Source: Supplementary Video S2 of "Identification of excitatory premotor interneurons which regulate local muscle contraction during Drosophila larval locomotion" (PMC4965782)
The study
The authors look for interneurons in the Drosophila larval nerve cord that act on motoneurons during crawling. They use calcium imaging, anatomy and optogenetics on two cell types called CLI1 and CLI2.

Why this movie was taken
It belongs to the optogenetic experiments on behaving larvae, and is the genetic control (w1118 crossed to UAS-CsChrimson). CsChrimson is a red-light-activated channel; with no Gal4 driver it should not be expressed in the CLIs. A third-instar larva, fed all-trans retinal, is filmed whole through a stereomicroscope in a single greyscale view; no fluorescent marker is shown. The protocol was 20 s without light, 20 s with red light (660 nm, about 30–40 µW/mm²), then 20 s without, recorded at 15 or 30 frames per second. No clock or scale bar is visible in the two frames seen. Image brightness differs greatly between the first and last frames; whether this marks the red light is not stated, nor whether the file covers the full protocol.

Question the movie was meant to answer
What do the larva's body shape and movement do before, during and after red light when no driver is present?

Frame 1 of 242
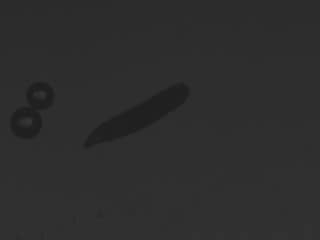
A third-instar Drosophila larva crawls by passing a wave of muscle contraction from segment to segment along its body, usually from tail to head when it moves forward. Motoneurons in the nerve cord drive each segment's body-wall muscles, which squeeze against the pressurised body fluid, so the soft body shortens locally and then re-extends. Premotor interneurons set the timing; CLI1 and CLI2 are the candidates in this study. CsChrimson would depolarise such neurons under red light, with dietary retinal as its chromophore. This larva carries UAS-CsChrimson without a Gal4 driver, so the CLIs should lack the channel. Any response to the light would therefore point to leaky expression or to the larva's own light sensing, and ordinary crawling would show that light and retinal alone do not disturb the motor circuit.

Here the larva lies elongated and nearly straight, neither bunched up along its length nor sharply bent, which argues against whole-body contraction or a deep turn. The narrow end with the dark tip is probably the head, where the mouth hooks sit, and the broad, rounded end the tail. One silhouette cannot tell a pause from a phase of the stride. The dim field probably precedes red light, though nothing in the frame confirms it.

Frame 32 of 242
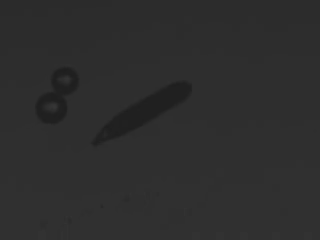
The larva is making a forward stride, which settles the earlier doubt between a pause and crawling and confirms the narrow, dark-tipped end as the head. Judged against the neighbouring round objects and debris, which shift together and so mark a moving dish or camera, the whole animal advances head-first by about a fifth of its body length. The tail moves up first while the head stays planted, so the body shortens slightly and its front end becomes blunt. The head then thrusts forward quickly to a sharp point, re-extending the body, and the tail follows again.

This tail-then-head order fits forward peristalsis, in which motoneurons are recruited from posterior to anterior segments. The late head thrust probably comes from anterior segments relaxing and being pushed out by body fluid, before the mouth hooks grip again. The silhouette does not resolve individual segments. The field stays equally dim, so this stride probably belongs to the baseline before red light.

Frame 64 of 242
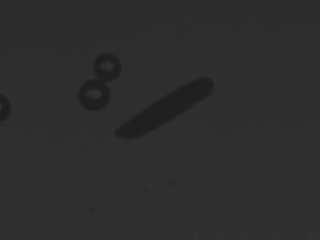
The larva completes another forward stride and starts preparing the next, so the crawling rhythm is continuing. Relative to the round objects, it advances by nearly a fifth of its body length again. The tapered head first draws in and becomes blunt as the tail begins to move up; the head then quickly thrusts out to a point. Within a few frames the tail makes its own quick advance and the body shortens slightly, and the head holds until the front blunts again. This alternation fits repeated posterior-to-anterior waves of motoneuron activity, with retraction and hydrostatic re-extension of the front segments completing each cycle, and the next wave starting at the tail almost as soon as the last one ends. One blunting follows the other after about 22 frames. About three of every eight frames repeat the one before, which fits 15 images per second shown at 24 frames per second; on that timing the cycle lasts about 0.9 s, close to the 1.07 ± 0.12 s measured for other third-instar larvae (PMC9199175).

During the thrust, the head angles slightly toward the round objects, while the axis of the trunk stays put. Slightly unequal left-right contraction probably causes this mild steering. The field remains dim, so this still looks like pre-light behaviour, though light onset is not marked.

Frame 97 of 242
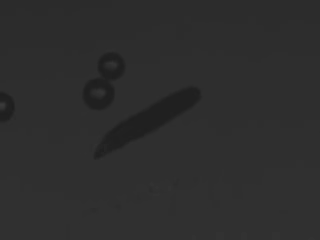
The larva keeps crawling forward but swings its front end from one side to the other between strides, and the second thrust is unusually slow. The blunted head first thrusts to a point angled about 20° toward the round objects, and the tail follows within a few frames. Head and tail then stay nearly still for about ten frames, probably while the next wave crosses the middle segments. The front blunts again about 20 frames after its last blunting and swings through roughly 30°, ending some 10–15° on the other side of the body axis. Instead of one thrust of about six frames, the head extends in two steps over about 14 frames. The tail hardly moves until the last frames, so the body ends about a tenth longer than it began. The trunk keeps its orientation, so only the head has been redirected so far.

The rhythm is held up here: in the earlier strides the tail advanced within about four frames of the head thrust, but now it has only begun to move some 29 frames after its last quick advance. The larva probably keeps its front segments contracting unequally and launches the next wave late. In other work, asymmetric contraction of anterior segments drives head sweeps, which alternate with peristalsis (PMC3156121), so this lies between steering within a stride and a brief, small head sweep. The silhouette cannot show which muscles act. The field is still dim, so nothing ties this turn to red light.

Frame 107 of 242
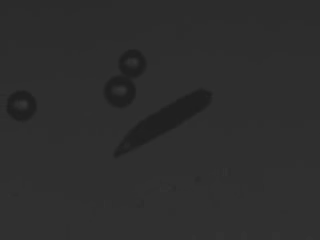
The larva has begun the next stride with its rear end while the head stays planted, which fits a new contraction wave starting in the posterior segments. Relative to the round objects, the head tip barely moves, but the tail advances by nearly a tenth of body length and the body shortens by a similar amount. Most of this happens in the first seven or so frames; the tail then nearly stops, while the head remains pointed, without the blunting that came before earlier thrusts. This quick tail advance comes about 33 frames after the previous one, against 21–22 frames before, so the slow turning thrust lengthened the cycle by about half.

The wave has therefore probably left the tail and is travelling through the middle segments, although the silhouette does not show it directly. The front still points about 10° off the rear axis, and the middle of the body has begun to follow it by a few degrees. In other larvae, peristaltic waves after a head sweep gradually bring the posterior segments into line with the head (PMC3156121). Mouth hooks gripping the substrate probably provide the anchor. Ordinary forward crawling has thus resumed with the steering bend still in place, and the field is still dim, with no sign of red light.

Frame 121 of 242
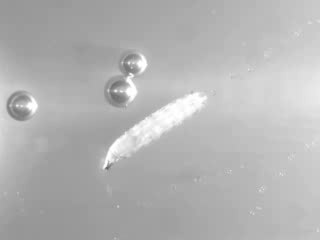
The larva completes its stride with another head thrust, which fits the posterior-to-anterior wave reaching the front segments. Head and tail stay almost still at first; the front then blunts while the field is still dim, and the head extends to a point about an eighth of a body length ahead. The tail advances only slightly, so the body lengthens. The head again angles away from the round objects, probably through unequal left-right contraction, continuing the earlier turn.

In the very last frame step the field brightens about fourfold, almost certainly red light switching on: in the sibling movies of larvae with a CLI driver (Videos S3 and S4) the same brightening comes at the same frame and the larvae begin to shorten within a few frames. The larva changes from silhouette to brightly lit, exposing dark mouthparts at the tip and confirming the head. Because blunting and most of the thrust came before the light, this stride was already under way and is not evidence of a response. A single lit frame cannot show how the larva responds. The larval eye carries blue- and green-sensitive opsins (PMC3873242), so it is probably only weakly driven by 660 nm light.

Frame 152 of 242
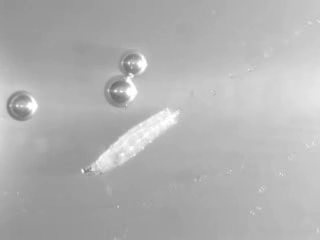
The larva completes its first full stride under the light and begins another, so the crawling circuit keeps cycling. The lit cuticle now shows the contraction wave itself. The tail moves up by about a tenth of body length in the first five frames while the mouthparts stay planted; both ends then nearly stop while a band of forward movement travels through the body, reaching the middle after about ten frames and the front quarter after about sixteen. The tail creeps up again as the front blunts around the dark mouthparts, and the head then thrusts out by nearly a fifth of body length. About five frames later the tail makes its next quick advance while the head holds. The pause at the two ends is therefore the time the wave needs to cross the middle segments.

Quick tail advances are about 24 frames apart, near the earlier rhythm. The thrust also swings the head back toward the round objects' side and the earlier bend reverses, as in the mild steering before.

The larva shows neither immobility nor sustained whole-body contraction, as expected if CsChrimson is absent without a driver. Sibling larvae with CLI drivers shortened by roughly 40% (Video S3) and 20% (Video S4) in the same time. The modest shortening here comes from the new tail advance and fits the normal stride.

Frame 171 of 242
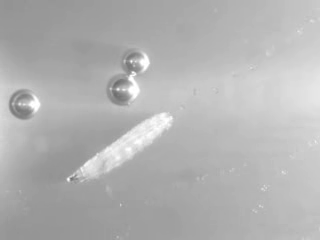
The larva finishes the stride it had begun and starts another, so its forward-crawling rhythm persists under the light. For about the first eight to ten frames both ends stay nearly still while the band of contraction can be followed through the middle of the body to the front quarter. The front then blunts around the mouthparts and thrusts out, advancing by nearly a fifth of body length and stretching the larva; most of this occurs within a few frames. About five frames after the thrust the tail moves up appreciably, shortening the body again, and its end becomes rounder, which fits contraction of the rearmost segments launching a new wave. Other work describes this link as a piston: when a wave reaches the head, the tail is moved forward and the next wave starts there (PMC9199175).

This tail advance follows the previous one by about 22 frames, so the slightly longer preceding interval was not the start of sustained slowing. Heading barely changes, suggesting roughly balanced left-right contraction. Continued coordinated strides weaken the case for a delayed light effect, as expected without a driver, though light offset remains unmarked.

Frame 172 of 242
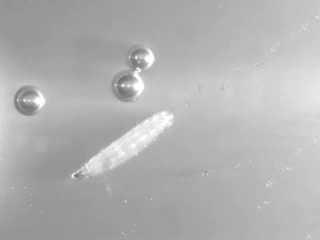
The larva is still in the early part of its new stride, with its rear segments moving up while the head stays anchored. Measured against the round objects, which shift together as the dish or camera moves, the tail advances by about 4% of body length in this single frame step. The dark mouthparts barely move, so the body shortens by roughly the same amount. The front stays pointed, with none of the blunting that has preceded earlier head thrusts.

This fits contraction still concentrated in the posterior segments, before the wave has reached the front. The mouth hooks are probably holding the substrate while the rear is drawn up, though the muscles themselves are not visible.

The field stays bright, and the tail's quick movement belongs to the normal cycle. One frame step adds little about a light response, beyond showing that the stride was not interrupted.

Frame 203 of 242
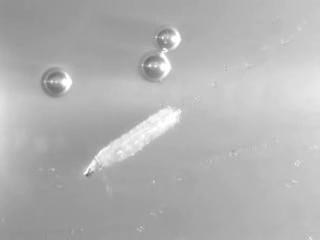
The larva completes another forward stride and swings its head aside as it does so, so crawling and steering both continue under the light. For about 15 frames the mouthparts hold their place relative to the round objects, and after its opening advance the tail only creeps up; during this time the band of contraction crosses the middle of the body and reaches the front quarter. The front then draws in slightly and, within about six frames, thrusts ahead by roughly 15% of body length and stretches the body. The tail follows about three frames later with a quick advance of nearly a tenth of body length, then stops while the head stays planted; the wave this launches has reached mid-body by the end.

The thrust angles the tip of the head some 25–30° away from the round objects, in the same direction as the turn made in the dim field. Stronger contraction on the inner side probably bends the front segments, and they have not yet realigned. Here the head extends in a single thrust, and the next wave is not held up as it was then.

Quick tail advances are about 24 frames apart, within the usual range. Timing and steering therefore still look like the baseline, as expected without a driver. The field stays bright, so recovery after light cannot yet be judged.

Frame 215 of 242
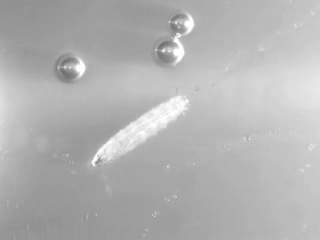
The larva is between its last quick tail advance and its next head thrust, and the contraction wave travels from mid-body into the front segments. For the first four or so frames, head and tail hardly move relative to the round objects, while the band of forward movement passes the front third. The tail then creeps forward by about 5% of body length. Meanwhile the narrow, pointed front fills out into a blunt cap around the dark mouthparts, which now lie slightly behind its leading edge. This blunting has preceded each earlier thrust and comes just as the wave arrives; probably the anterior segments shorten and thicken while the mouth hooks release. The tail moving up as the front blunts fits the two ends being coupled through the body, as in the piston description from other work. In the last few frames the front edge starts forward, so overall body length ends about unchanged.

The bend from the previous turn has relaxed to a gentle curve, as the body lines up behind the head again. The field is still bright, and the stride's order persists, so nothing here suggests a light effect.

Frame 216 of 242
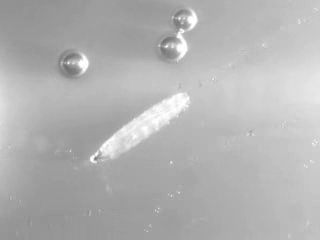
The larva is now in its head thrust, as the front segments switch from shortening to re-extending. Relative to the round objects, the mouthparts move forward by about 4% of body length in this single frame step, and the blunt front narrows to a point around them. The tail creeps up by perhaps 2%, so the body lengthens only slightly.

The blunting just before was therefore the run-up to this thrust, as in earlier strides. The anterior muscles are probably relaxing while body fluid, still pressurised by contraction behind them, pushes the head out; the mouth hooks must be free of the substrate, since the mouthparts travel with the tip.

The head goes slightly toward the round objects' side, against the previous turn, probably a mild left-right imbalance. The field stays bright and the thrust looks like those before, though one frame adds little about light sensitivity.

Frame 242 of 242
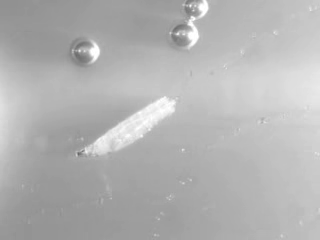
The larva finishes its head thrust and makes one more full stride, so forward crawling persists to the end of the movie. By about four frames in, mouthparts and tail have each advanced some 7% of body length relative to the round objects. Both then stay nearly still for about nine frames while the band of contraction crosses the middle of the body. The front blunts around the mouthparts and thrusts ahead by nearly a fifth of body length; the tail creeps up during the blunting and makes its quick advance at the same time as the thrust, some 14% over those frames. Here the end of one wave and the start of the next coincide, where earlier in the light the tail followed by several frames. The head then holds as the tail finishes moving up and the new wave leaves the rear.

The front ends bent toward the round objects, another steering movement like those before light. Blunt phases are about 20 frames apart, slightly short of earlier cycles but no clear acceleration.

Across the bright period the larva neither stops, stays contracted nor goes limp, supporting little effect of light without a driver. The field never dims again, so recovery after light is not shown. The file holds about 5 s before and 5 s after light onset if it was taken at 15 images per second, so it is an excerpt of the 60 s protocol.

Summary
A crawling larva sends a wave of contraction from tail to head, probably driven by motoneurons recruited segment by segment, while pressurised body fluid helps re-extend each part. In the dim half only the movements of the two ends showed this; in the lit half a band of forward movement could be followed along the body, from rear to front quarter in about 13 frames. Individual muscles and neurons were not visible. The larva crawled forward throughout. In each stride the tail moved up quickly, both ends then nearly stopped while the wave crossed the middle, and the front blunted and thrust ahead by about 12–20% of body length as the tail crept up. The next quick tail advance came within about six frames of the thrust. The cycle repeated every 19–27 frames, about 0.8–1.1 s if the images were taken at 15 per second, except for one of about 33 frames. In the dim field the larva made strides by frames 32 and 64 and by frame 97 swung its head through about 30° in a slow, two-step thrust, which delayed the next wave until about frame 101. The field brightened at frame 121, almost certainly red light switching on, with a head thrust already under way. Strides continued through frames 152 and 171, with another head swing by frame 203 and a last full stride before frame 242. The head swung from side to side, but the trunk axis changed by only about 5°.

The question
The movie answers the question partly. Before light onset (frames 1 to 120), the larva crawls with strides about 22 frames apart, mild steering and one slower turn. In the light (121–242), it keeps the same stride order, an average cycle of about 22 frames and similar head swings. It shows no arrest, sustained contraction or limpness; frames 152, 203 and 242 show an extended, normally tapered body. Sibling movies with CLI drivers brighten at the same frame, and those larvae begin to shorten within a few frames, by roughly 40% (Video S3) and 20% (Video S4), and stop crawling. That contrast supports little or no effect of red light and retinal without a driver. The period after light is not shown, because the field never dims again. One larva over about 5 s of light cannot exclude a small or late change.

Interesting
First, the quick tail advance followed the head thrust by about six frames or less, and by frame 236 the two coincided. Other work describes head and tail as coupled like a piston, so that a wave reaching the head moves the tail and starts the next wave (PMC9199175). The timing is clear; whether the link is mechanical or neural is not shown. Holding the head or tail still while imaging muscle GFP or motoneuron calcium would test which one triggers the next wave.

Second, the larva swung its head during head thrusts, to alternate sides (frames 97, 152, 203 and 242). The largest swing, in the dim field, stretched one cycle to about 33 frames, while the one by frame 203 caused no such delay. Steering commands may be gated to the end of the wave and, when strong, may hold back the next one. With so few turns this is a moderate-to-weak inference. Scoring bend size against the delay of the next tail advance in many larvae, with left-right muscle imaging, would test it.

Third, the larva did not pause or withdraw at the brightening (frames 121–152). This may reflect weak red sensitivity of the larval eye, whose opsins are tuned to blue and green (PMC3873242), or the stride may simply be hard to interrupt; confidence is low from one onset. Comparing red with blue pulses, timed to different stride phases, in normal and photoreceptor-deficient larvae would separate these.

